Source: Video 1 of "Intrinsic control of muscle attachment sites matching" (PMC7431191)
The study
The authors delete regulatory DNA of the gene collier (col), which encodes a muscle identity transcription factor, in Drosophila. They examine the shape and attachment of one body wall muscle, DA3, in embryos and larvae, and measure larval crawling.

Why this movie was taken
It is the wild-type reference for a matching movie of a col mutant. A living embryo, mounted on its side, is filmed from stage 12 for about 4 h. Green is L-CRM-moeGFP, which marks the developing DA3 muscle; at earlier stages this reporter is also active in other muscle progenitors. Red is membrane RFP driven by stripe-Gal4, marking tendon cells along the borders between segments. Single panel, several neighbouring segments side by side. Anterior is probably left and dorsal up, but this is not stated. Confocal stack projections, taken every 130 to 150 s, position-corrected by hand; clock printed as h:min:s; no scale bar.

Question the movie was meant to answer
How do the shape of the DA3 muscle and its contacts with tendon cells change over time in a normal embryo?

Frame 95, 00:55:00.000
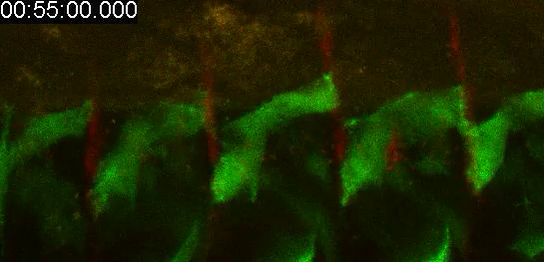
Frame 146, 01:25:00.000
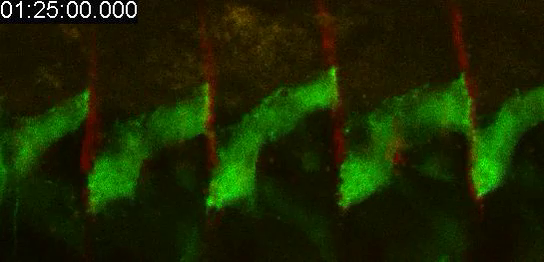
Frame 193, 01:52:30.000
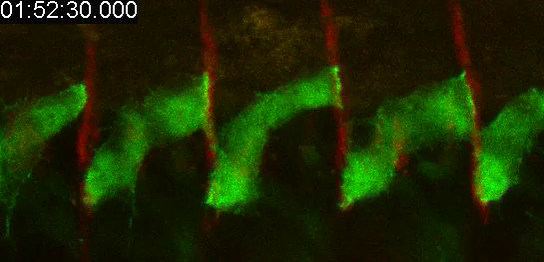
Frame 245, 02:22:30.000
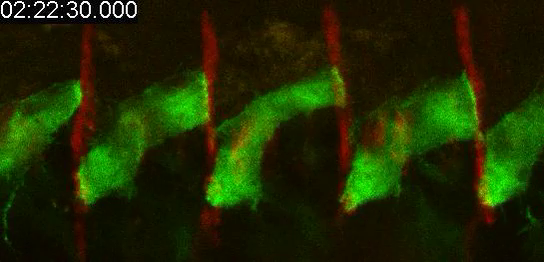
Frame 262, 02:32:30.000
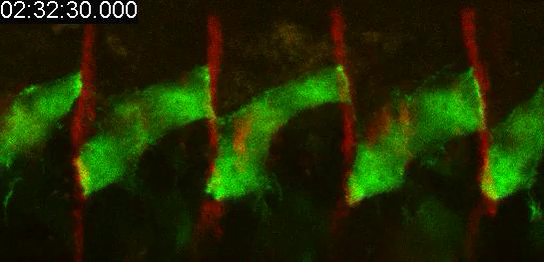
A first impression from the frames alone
Transient extra points recur at one corner of normal DA3 muscles and may foreshadow a branch site. Seen in frames: the middle muscle forms a second ventral point from about 00:47, and branched filaments there between about 02:12 and 03:20. The muscle ahead extends a ventral filament around 01:30 to 02:20, then a thin sheet. The muscle behind extends a ventral spike near 03:20. None visibly gains a labelled attachment. Most of these come from the same corner in serially repeated muscles, so this looks like a preferred site rather than random ruffling. Inference: this corner may retain the ability to make a second, more ventral end, which normal identity control prevents from stabilising; a shape defect in col mutants could begin as failure to withdraw it. The mutant movie is not shown here.

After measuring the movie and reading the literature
Thin feelers recur at one muscle corner
In one normal fly embryo, two of three fully framed copies of the same muscle repeatedly put out and withdraw thin feelers at the lower rear corner of their front end, but the one branched muscle in the mutant film is forked on the opposite, upper edge.

Two tests this claim needs are missing or adverse. Protrusion frequency at the corner could not be compared between genotypes, because bright underlying cells saturate the measure in the mutant, and there is no second wild-type movie. The enrichment also fails in one of three muscles.

A DA3 muscle precursor has a broad anterior end that must anchor to lateral tendon cells. The first reader proposed that its ventral rear corner repeatedly makes extra points and marks where a branch would form in a col mutant.

The protrusions are real but uneven. In the muscle ahead, a thin straight filament grows from about 01:43, reaches about 40 pixels by 01:52-02:05 and is gone by 02:22; a control window is mostly empty. The middle muscle makes filaments, some forked, from about 02:12 to 03:20. Its early point is confounded by an out-of-focus band. The muscle behind makes only small spikes; showier filaments beside it belong to another dim cell. An edge-cut fourth muscle has a long filament too.

On the ventral margin the corner is enriched in 2 of 3 muscles: 24 and 29 of 70 images in the outer zone. In the third it is 20 of 70, below a neighbouring position with 25, and 8 of 70 close to the outline. Over half the outer-zone detections in the muscle ahead come late, when another cell's filaments are nearby. Dorsal maxima are 18, 38 and 24 of 70, so the corner is not the preferred site of the muscle.

The proposed meaning is not supported. The one attributable branched muscle in the mutant movie retains an anterior-dorsal arm while its ventral arch stays smooth, and the authors attribute branches to dorsal anterior projections that fail to retract. Bifid DA3 attachments in two other mutants are also anterior.

The plainest reading is exploratory filopodia at the free rim of a muscle end, as known for other myotubes. Tip overlap with tendon signal rises around 02:20-02:40, but the middle muscle's filaments outlast this; a causal link is inferred only. A serious rival is contact with neighbouring cells: dorso-lateral adult muscle precursors lie beside DA3 and send filopodia to muscles. The cells here are unidentified.

The source describes dorsal filopodia and filopodia at the rims of anchoring, not this corner. What is left is a small descriptive detail in one embryo.

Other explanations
(1) Contact with neighbouring GFP-positive cells (about 28%, may coexist). For: dim cells below the muscles at f275-318 have their own filaments near the corner; late enrichment in 'ahead' coincides with them; adult muscle precursors send filopodia to muscles and long processes along nerves, and dorso-lateral ones lie between DO3/DO4 and DA3. Against: at f180-223 the ahead filament is continuous with DA3 and no GFP cell is visible at its tip. Cells not identified.
(2) Overlap with, or remnant of contact to, the oblique reporter-positive band (about 6% for the whole; likely for part of the early middle point, f73-125). Against: the ahead filament lengthens from near zero.
(3) Noise or display artefact (about 3%): control windows are mostly empty, though not always.
(4) Latent second ventral end withdrawn under col control (about 3%): the mutant branch seen is on the other margin.

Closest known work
Nearest: PMC7431191 (opened; source): same muscle and movie, transient filopodia that withdraw, branches from retained ones; differs in margin. New at most: the ventral rear corner as a recurrent site in 2 of 3 muscles of one embryo. PMC6127725 (opened, passages): lateral transverse myotube filopodia suppressed as attachments form; other muscles, at tips. PMC4749548 (opened, passages): adult muscle precursor filopodia contact muscles; protrusions come from the other cell. PMC4954755 (opened, passages): aop DA3 with DA3 and DA2-like anterior attachments, edl bifid anterior DA3 attachment. PMC8762229 (opened, passages): filopodia at myotube ends. PMC11417883 (opened, passages): bipolar guidance review. The slit and nau papers cited by the source were not found in searches and not read.

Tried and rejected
Ridge map on Video 2: saturated (occupancy up to 1.0), so no genotype comparison. First shell map, 4-14 px: corner top in ahead and middle, not in behind (0.19 against 0.41 at the fifth tenth). Geometric corner finder: fails in 'behind' and in late 'ahead', when the corner is not the extreme point. Front-muscle trace: early values are dim cell texture. No micrometre conversion: main movie has no scale bar. The block-shift p values treat images within one embryo as data and are descriptive.

